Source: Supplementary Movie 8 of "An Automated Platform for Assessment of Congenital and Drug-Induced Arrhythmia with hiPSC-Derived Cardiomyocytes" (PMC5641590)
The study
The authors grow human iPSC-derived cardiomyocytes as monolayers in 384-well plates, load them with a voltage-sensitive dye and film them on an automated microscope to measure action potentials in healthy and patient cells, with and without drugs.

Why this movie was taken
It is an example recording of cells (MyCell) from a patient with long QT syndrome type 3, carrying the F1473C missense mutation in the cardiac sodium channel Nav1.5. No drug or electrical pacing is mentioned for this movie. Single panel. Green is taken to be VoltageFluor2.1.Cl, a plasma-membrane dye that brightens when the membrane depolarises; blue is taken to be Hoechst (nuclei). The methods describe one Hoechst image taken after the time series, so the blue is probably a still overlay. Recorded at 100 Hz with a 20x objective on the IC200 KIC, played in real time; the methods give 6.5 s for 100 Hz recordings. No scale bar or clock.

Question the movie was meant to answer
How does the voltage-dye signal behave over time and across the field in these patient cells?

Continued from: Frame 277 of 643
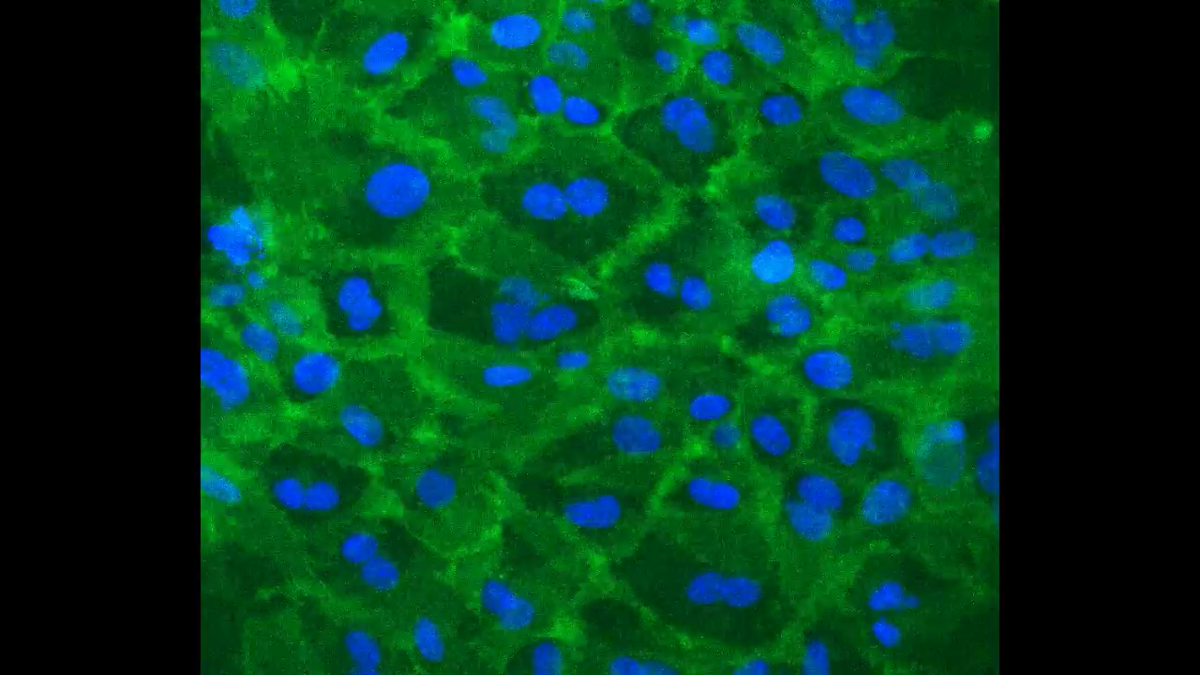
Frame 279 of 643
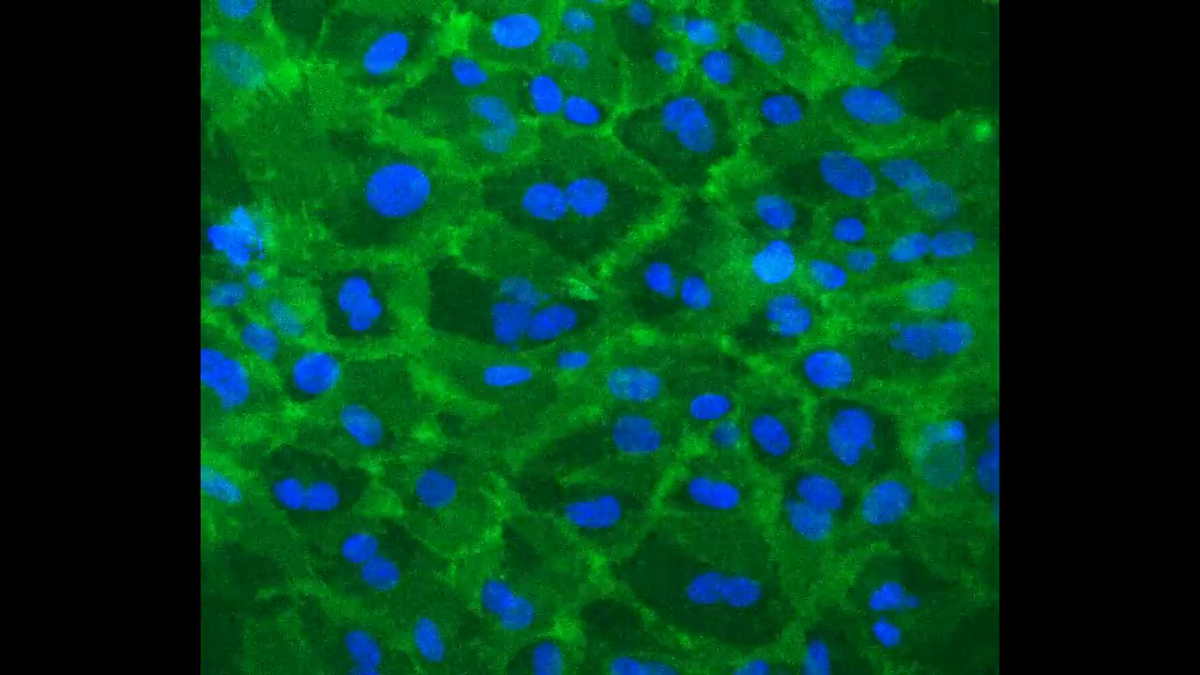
The sheet is finishing its second upstroke and moving toward the plateau. Over these 20 ms VoltageFluor brightens slightly more, along borders and over cell bodies alike, but far less than in the jump just before, and no cell dims or lags visibly.

The first beat rose the same way, a large step and then a smaller one, so the slower finish is probably a repeatable feature of this action potential. In cardiomyocytes generally, most Nav1.5 channels inactivate within milliseconds of opening, and L-type calcium current takes over the inward side near the peak. That handover could explain the slower finish, though cells firing a few milliseconds apart would blur the rise similarly at 10 ms sampling. Late sodium current through F1473C channels that fail to stay shut would begin to matter from here, but only the length of the coming plateau could suggest it. Borders have barely moved yet, as in the first beat, where contraction followed the upstroke with a delay.

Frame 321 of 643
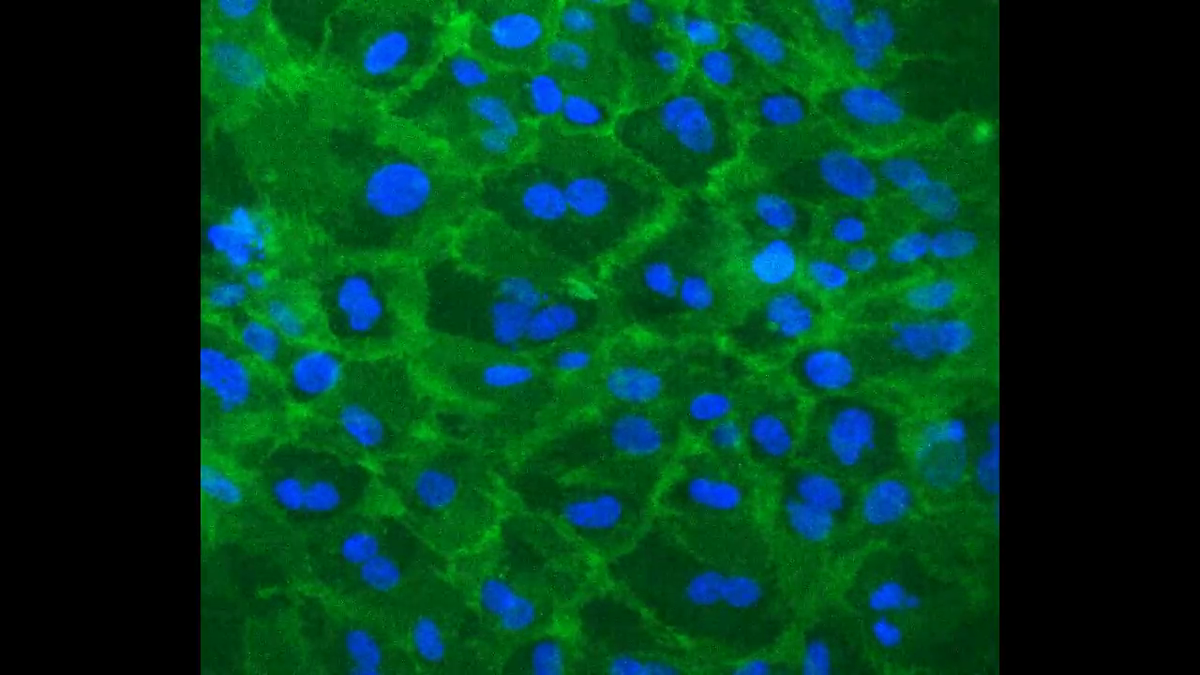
The sheet contracts for the second time during its plateau. Dye-outlined borders shift inward from opposite sides of the field, farthest at roughly 0.15 to 0.25 s after the upstroke, then begin to return. Membrane beside the lobed nucleus and the border near it take part, while the nuclei stay put because they are a still overlay. Both the delay and the distance match the first beat, so excitation-contraction coupling is intact here: calcium entry and release probably activate myosin throughout the sheet. The cells tug on one another, so movement in any one place need not be that cell's own shortening.

VoltageFluor holds near its peak for the first 0.1 to 0.15 s, then declines gently, keeping about two-thirds of its rise 0.45 s after the upstroke. The fast fall has not begun, as at this stage of the first beat, which favours a reproducible plateau. Waning L-type current, growing hERG current and perhaps late sodium current through F1473C probably set its slope together. Moving membrane alters the dye signal locally, so voltage is better judged across the field than from one border.

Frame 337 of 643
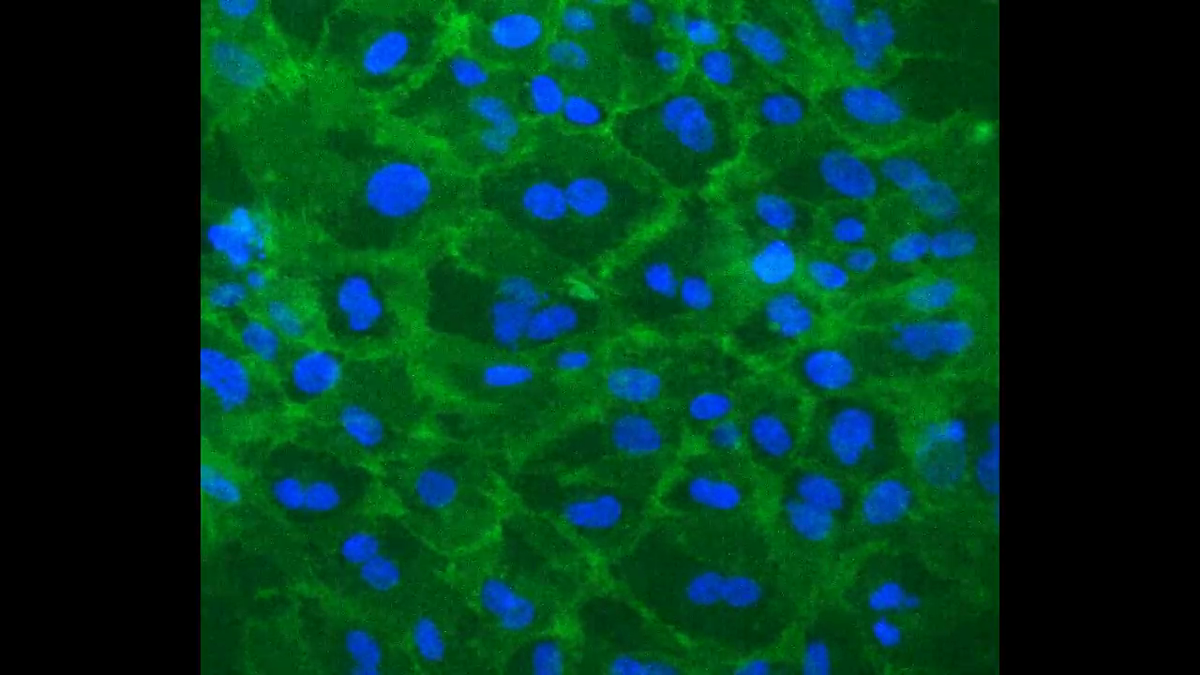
The sheet turns from plateau into the fast repolarisation of its second beat. VoltageFluor at first keeps declining gently, then bends down about 0.55 s after the upstroke. It ends these 0.16 s with about a third of its rise, half of what it had at the start. Borders and cell bodies fall together, with no rebrightening and no cell left behind. The broad cells around the large round nucleus show it most clearly, probably because they offer more dyed membrane in focus.

The bend comes at almost the same delay as in the first beat. The plateau therefore seems to end when L-type current, plus any late sodium current through F1473C, has waned enough for recovering hERG channels to win, and from there repolarisation reinforces itself. The repeatable timing does not identify which current sets it. No early afterdepolarisation is visible so far.

The borders continue back toward their resting positions, so relaxation and repolarisation proceed together.

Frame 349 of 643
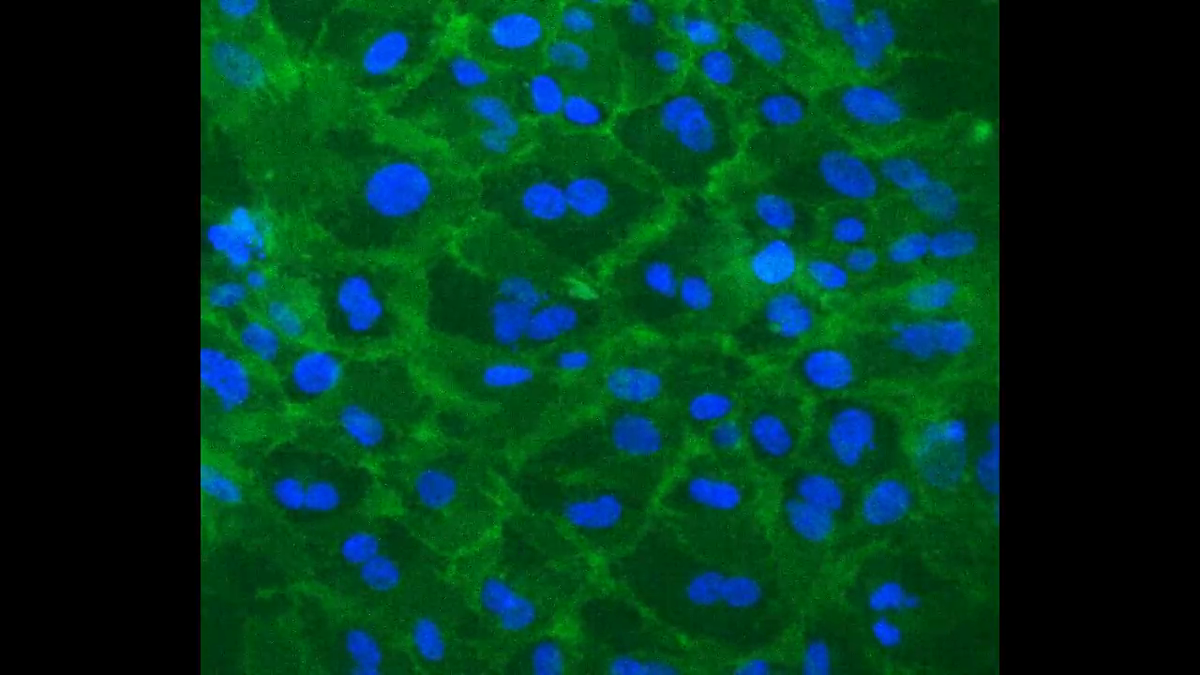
The sheet finishes its second action potential. VoltageFluor drops from about a third of its rise to almost nothing over these 0.12 s, along borders and over cell bodies, steeply at first and then in a short tail. The membrane is 90 percent repolarised about 0.68 s after the upstroke, the same as in the first beat, and is close to diastolic voltage now, though only a flat stretch will confirm it.

The sodium-calcium exchanger may help draw out the final tail. As it clears calcium left from the beat, it carries net inward current that opposes hERG and the other potassium currents. Late sodium current through F1473C could add to that opposition, but the dye reports only the summed voltage, not which current sets it. Borders have nearly finished sliding back, which also suggests that calcium is being cleared.

The fade runs one way, with no rebrightening in any cell, so this beat also passes through its vulnerable late phase without a visible early afterdepolarisation. No cell stays bright as its neighbours dim, consistent with intact coupling.

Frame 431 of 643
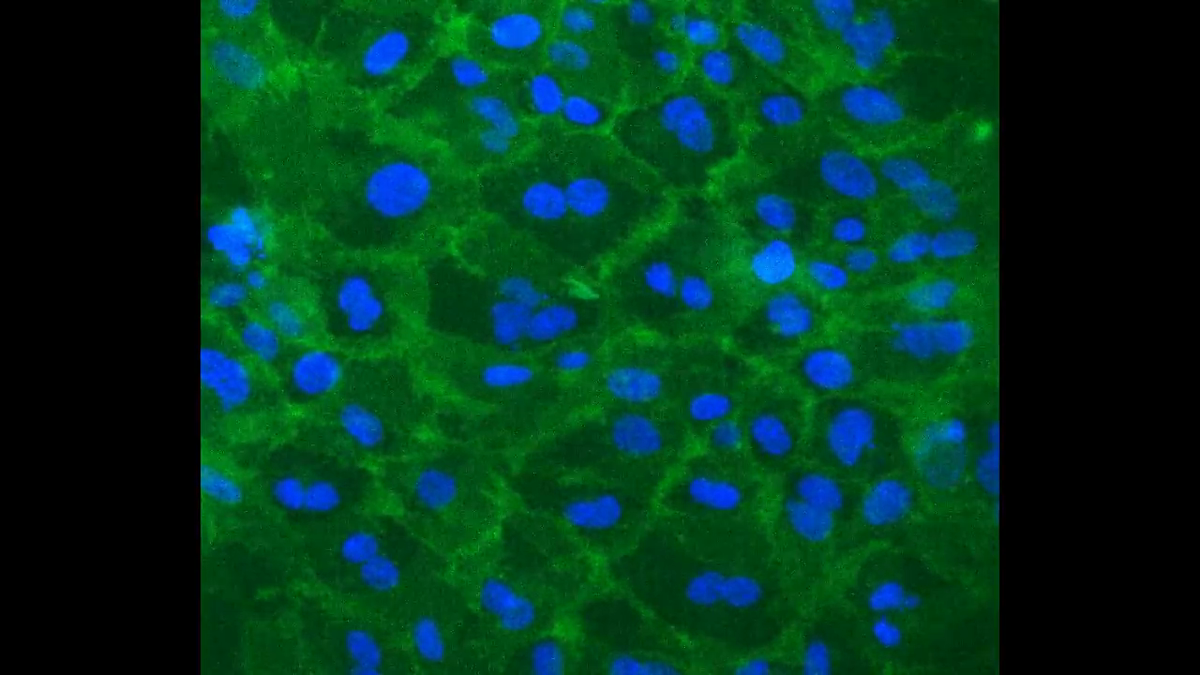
The sheet has returned to diastole after its second beat. VoltageFluor levels off early in these 0.82 s and then changes by no more than flicker, along borders and over cell bodies alike. That flat stretch places the end of this action potential at roughly 0.75 to 0.85 s after its upstroke, close to the first beat, so the long duration repeats in both beats seen so far.

During this rest the cells are probably restoring their ions: the sodium-potassium pump exports sodium while SERCA and the sodium-calcium exchanger clear calcium. If F1473C lets in extra sodium, the exchanger would remove calcium less effectively, and calcium overload could then trigger delayed afterdepolarisations. No cell or patch brightens in that way, although a small or very brief event could escape notice.

About 1.55 s have passed since the upstroke. If the rhythm is regular, the next beat should come in roughly 0.55 s, giving a first test of rate stability.

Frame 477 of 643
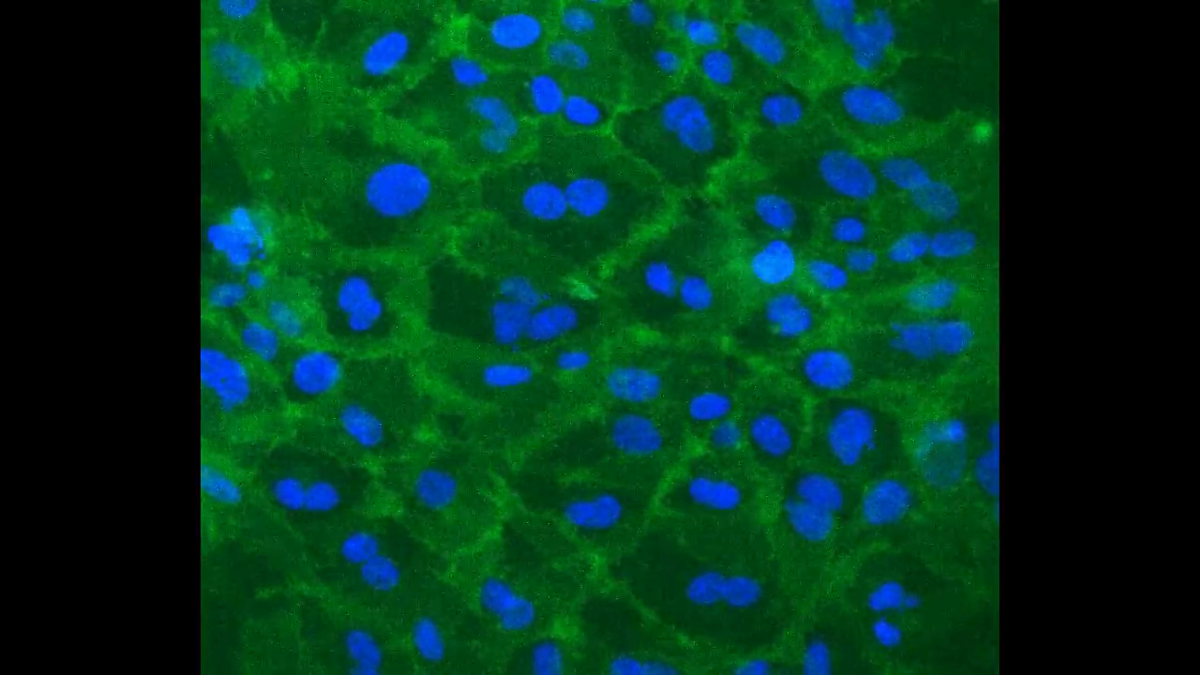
The sheet stays in diastole for another 0.46 s. VoltageFluor shows no upstroke, no premature beat and no cell or patch brightening alone. About 2.0 s have passed since the second upstroke, so this cycle is already nearly as long as the first, at 2.1 s, and any shortening of the rhythm can now be only slight.

Averaged over the field, the signal creeps up by only about 2 percent of the beat's amplitude, which would be a couple of millivolts if a beat spans about 100 mV. A 10 mV pacemaker drift would have stood out, as the slow climb before each beat does in the healthy recordings from the same study. So cells here are hardly driving themselves toward threshold by HCN or sodium-calcium exchange current. More likely they are resting cells waiting for a wave from elsewhere in the well. Outward potassium current still appears to balance inward current, including any sodium leak through F1473C.

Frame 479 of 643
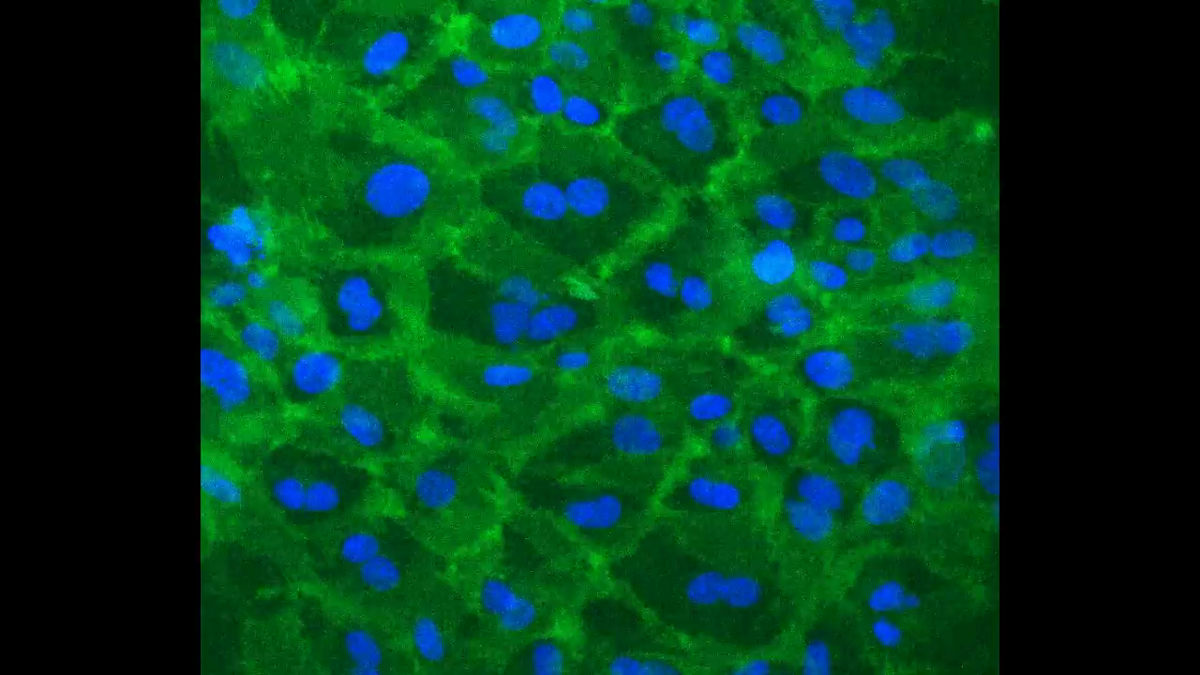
The sheet fires its third action potential. VoltageFluor jumps along borders and over cell bodies across the field within 20 ms, in one abrupt step like the first two upstrokes, reaching more than four-fifths of its full rise. No cell is left out, so Nav1.5 again appears available enough for a fast, regenerative upstroke, and coupling still carries excitation through the whole sheet. The faint unevenness across the field repeats that of the second beat. This fits a wave arriving by the same route, though fixed camera timing would repeat too.

This upstroke comes about 2.0 s after the second, against 2.1 s for the previous cycle, so the rhythm is near 30 beats per minute and varies by only about 4 percent. Such steadiness fits a pacemaking region with a stable clock, probably set by HCN current and rhythmic calcium release driving sodium-calcium exchange. The nearly flat diastole here suggests that it lies elsewhere in the well. Regularity also argues against triggered beats from afterdepolarisations, which typically arrive early and unevenly. Two intervals are still few. The near-constant rate does make the coming plateau a fair test of whether action potential duration repeats.

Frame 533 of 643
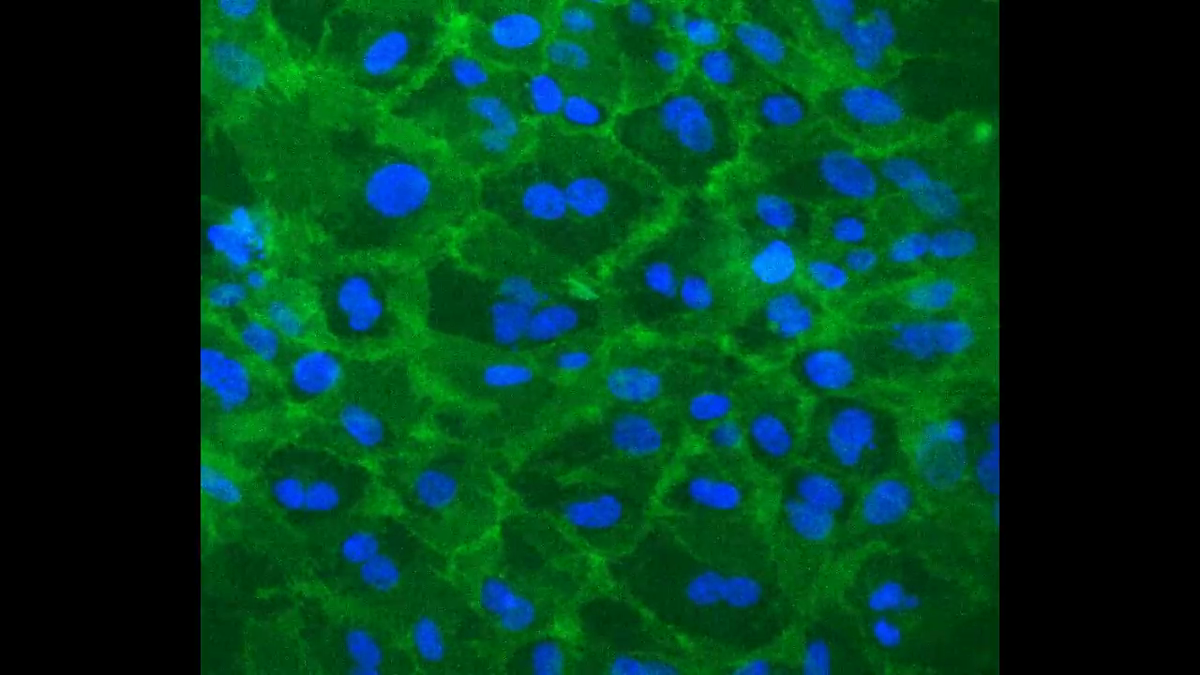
The sheet completes its third upstroke, contracts and passes through its plateau to the edge of fast repolarisation. Borders draw inward from opposite sides of the field, farthest at roughly 0.15 to 0.3 s after the upstroke, and then partly return. The membrane beside the lobed nucleus moves again with them. Because the same displacement follows all three upstrokes by the same delay, this is contraction, not video noise, and each action potential probably releases enough calcium to shorten the cells.

VoltageFluor finishes its rise, stays near its peak for about 0.1 s, then declines gently. About 0.55 s after the upstroke it still keeps a little over half of its rise and is just beginning to steepen, with no rebrightening and no cell left bright. This action potential is following the course of the first two. At a nearly constant rate, each beat probably begins with similar sodium-channel recovery, calcium load and hERG availability, which would explain the repeatable shape. A stable late sodium current through F1473C could be one part of that balance, but repeatability does not show that it is.

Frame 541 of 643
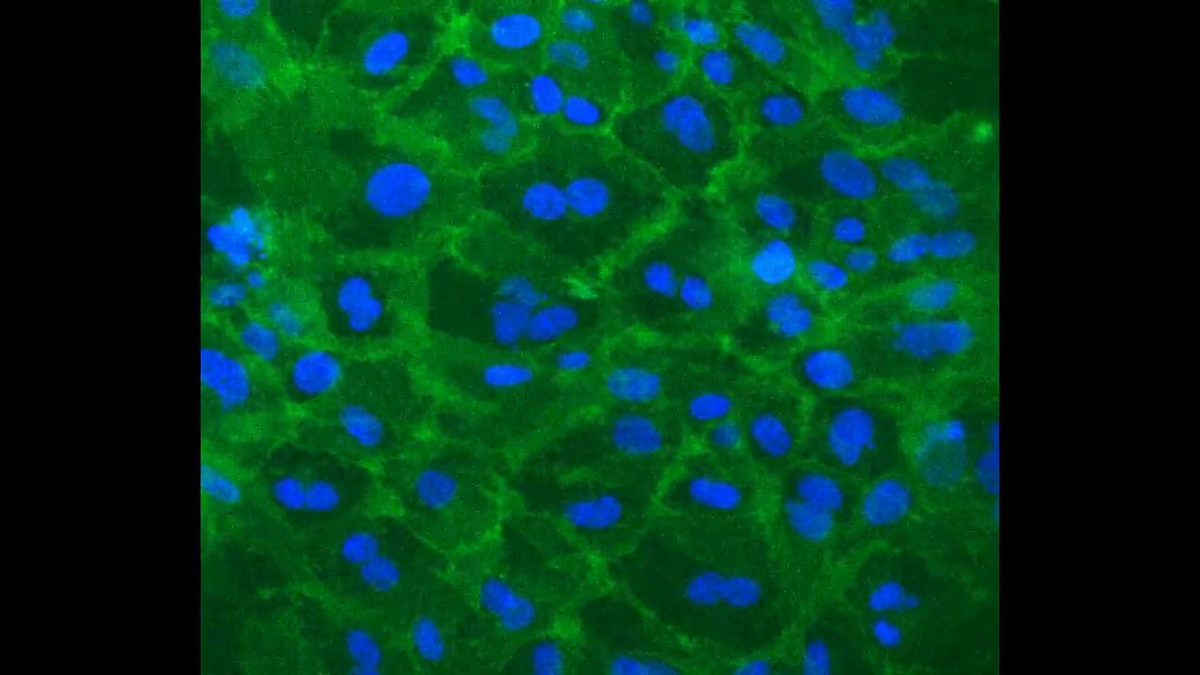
The sheet is in the fastest part of its third repolarisation. VoltageFluor loses more than a quarter of the beat's amplitude in these 0.08 s, halving from just over half to just over a quarter, along borders and over cell bodies and with no rebrightening. The steep fall comes at about 0.6 s after the upstroke, as it did in both earlier beats, so a long plateau ending in a brisk phase 3 has now recurred in three out of three. hERG current recovering as L-type channels close would produce that acceleration.

The broad cells around the large round nucleus and their smaller neighbours dim together. In cardiac tissue generally, net membrane current is small during much of repolarisation, so even modest gap-junction current can even out voltage differences between neighbours. The common time course is therefore probably a tissue average: a cell with more late sodium current through F1473C, or less hERG, could be pulled along by the others. Uniform fading shows coordinated repolarisation, but not that every cell has the same currents. No early afterdepolarisation is visible.

